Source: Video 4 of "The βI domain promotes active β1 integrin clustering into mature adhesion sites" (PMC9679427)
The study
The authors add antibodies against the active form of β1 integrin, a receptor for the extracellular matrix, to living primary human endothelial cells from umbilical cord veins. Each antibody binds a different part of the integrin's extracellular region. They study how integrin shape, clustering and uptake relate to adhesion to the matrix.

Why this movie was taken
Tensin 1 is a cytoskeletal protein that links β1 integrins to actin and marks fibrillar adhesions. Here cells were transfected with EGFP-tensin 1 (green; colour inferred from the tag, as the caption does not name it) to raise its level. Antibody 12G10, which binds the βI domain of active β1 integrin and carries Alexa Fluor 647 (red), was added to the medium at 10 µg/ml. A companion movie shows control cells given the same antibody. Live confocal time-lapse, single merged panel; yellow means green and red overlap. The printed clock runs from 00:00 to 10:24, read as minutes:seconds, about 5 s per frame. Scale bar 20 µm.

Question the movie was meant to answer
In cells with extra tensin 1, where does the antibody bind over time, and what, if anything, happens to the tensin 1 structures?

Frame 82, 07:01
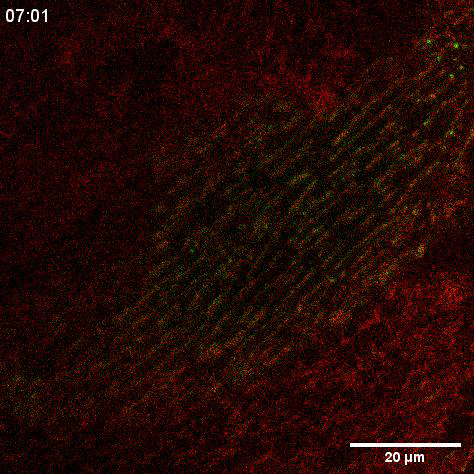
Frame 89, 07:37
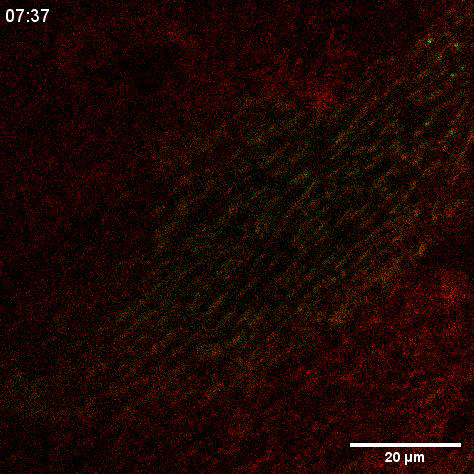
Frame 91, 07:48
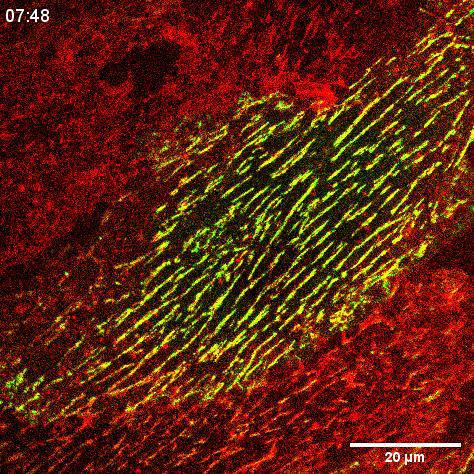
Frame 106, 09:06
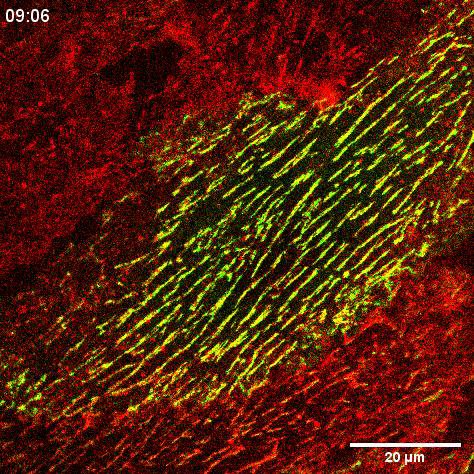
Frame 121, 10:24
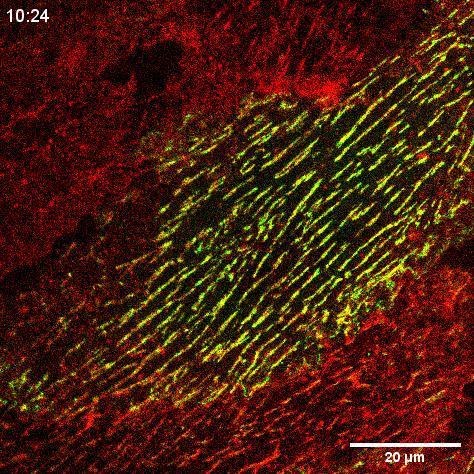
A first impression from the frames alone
A tensin 1 loop advances and breaks into spots at the cell edge while fibrillar adhesions beside it stay fixed. Seen: from about 07:42 a net-like tensin 1 fringe is visible at this border. From 07:48 to 10:24 the loop's outer rim moves outward by roughly 1.5 µm and becomes spotted, while streaks a few micrometres away stay put. Focused views up to 03:33 show mainly streaks and one small irregular cluster here. Known: tensin 1 mostly marks mature, slow fibrillar adhesions, so a rim moving within minutes is unexpected. Inference: excess tensin 1 may enter young adhesions, a ruffle, or the rim of a membrane opening. The cell could be extending over its neighbour. When the lace formed is unknown because focus was lost in between.

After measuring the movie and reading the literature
Cell edge moves outward while older adhesions stay
In one tensin 1-loaded endothelial cell, a lacy tensin 1 loop at the lower edge moved about 1 to 1.6 micrometres outward in two minutes while the long adhesions behind it stayed in place, which fits ordinary edge spreading; when it began and whether the antibody caused it are not settled.

The cell carries extra tensin 1, a protein best known from long, slow fibrillar adhesions. The first reader saw a lacy tensin 1 loop at the lower border move out and become spotted while nearby streaks stayed. This is one loop in one cell, and no other movie has tensin 1, so repetition, antibody effect and structure identity could not be tested.

The observation holds. The field drifts by 0.6 µm during frames 91-121. With that removed, 7 of 7 directions on the lower arc advance, by 1.0-1.6 µm in about two minutes; the right side stays. Brightness along the arc becomes more uneven, from 0.17 to 0.40, with noise near 0.05.

The loop is not alone. From frame 91 on, 5 of 5 lower or right sites move out, by 0.7-3.6 µm, against 0 to 0.7 µm at 3 upper sites. Interior streak width hardly changes. A focal change would not readily favour one side, so late real movement is the best reading, about 80%. Two measures are less kind: one of three upper sites also brightens, and the upper border gains area at one of four thresholds.

Onset is less secure. At the loop, signal is near zero relative to streaks to frame 52, then climbs, and the edge moves from -4.5 µm to -0.8 µm by the refocus. An early image artificially blurred and dimmed shows no such movement at the loop. But 3 of 7 sites show little until the refocus and then jump, an upper site brightens only while out of focus, and the blur control cannot mimic a shift to another plane. I put onset at 4:40-5:40 at about 60%; an existing fringe uncovered by a plane change remains possible.

The simplest biology is a spreading lamella with tensin 1 in young adhesions. This is inference. The dim gap could be a thin spot, fold or small opening. The reader's premise that moving tensin 1 is unexpected is weak: tensin 1 is known in peripheral adhesions and near leading edges, and umbilical vein endothelial cells make local lamellipodia, 1-5 µm within about five minutes, without this antibody.

The paper reports only that fibrillar adhesions persist; Fig 3B shows the larger outline unmarked and crops the interior. What remains new is one live example. A focus-locked tensin 1 cell filmed before and after 12G10 would settle onset and cause.

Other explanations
1. Lateral drift: accounts for about 0.6 µm of raw motion, not the registered advance. Under 3%.
2. Focal plane change uncovering an existing lace. For: both borders brighten during focus loss, 3 of 7 sites jump at refocus, the diffuse cell interior is visible only in the later plane. Against: loop edge nearly continuous across refocus; late advance stronger on the lower and right side with steady streak width. About 35% for the onset, about 7% for the advance after frame 91.
3. Membrane opening or dorsal ruffle at the loop. For: loop shape, dim centre. Against: other lower sites advance too. About 10%, and compatible with spreading.
4. Spreading caused by 12G10, alone or with extra tensin 1. Untestable here. About 10%.
5. Saturation or bleaching: at most about 1.1% of green pixels saturated after frame 91 in the frames sampled. Under 2%.

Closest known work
Nearest: PMC4320108 (opened): HUVEC monolayers show frequent local lamellipodia with no added antibody. Same: cell type and edge behaviour. Differs: GFP-actin, not tensin.
PMC7815704 (opened): junction lamellipodia of 1-5 µm within about 5 min overlap neighbouring endothelial cells. Same: size and timing. Differs: VE-cadherin and actin.
PMC7328166 (opened): tensin 1 in vinculin- and talin-positive peripheral adhesions of fibroblasts. Differs: fixed cells, no moving rim.
PMC4890666 (opened): tagged tensin 1 in focal adhesions near leading edges. Differs: fibroblasts, no lace.
PMC9462884 (opened): restates tensin 1 in both focal and fibrillar adhesions; tensin seems less important for spreading. Differs: about tensin 3.
PMC8437435 (search listing only): asymmetric junctional protrusions.
Left as new: only one live example of a lacy, moving tensin 1 fringe in an endothelial cell.

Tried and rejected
Raw motion as the measure: includes 0.6 µm drift. Mask area: lower border gains about 45-130 µm² by the end, upper border has no consistent sign and gains at one threshold; not used as evidence of one-sidedness. First kymograph edges: threshold-dependent. Blurred-template test: fails at 'right' and does not model an axial shift. Antibody in newly covered area: script failed first, so no claim; green-red correlation in the loop region 0.49-0.60 against 0.93-0.94 in streaks after frame 91, possibly crowded by the neighbour's red.

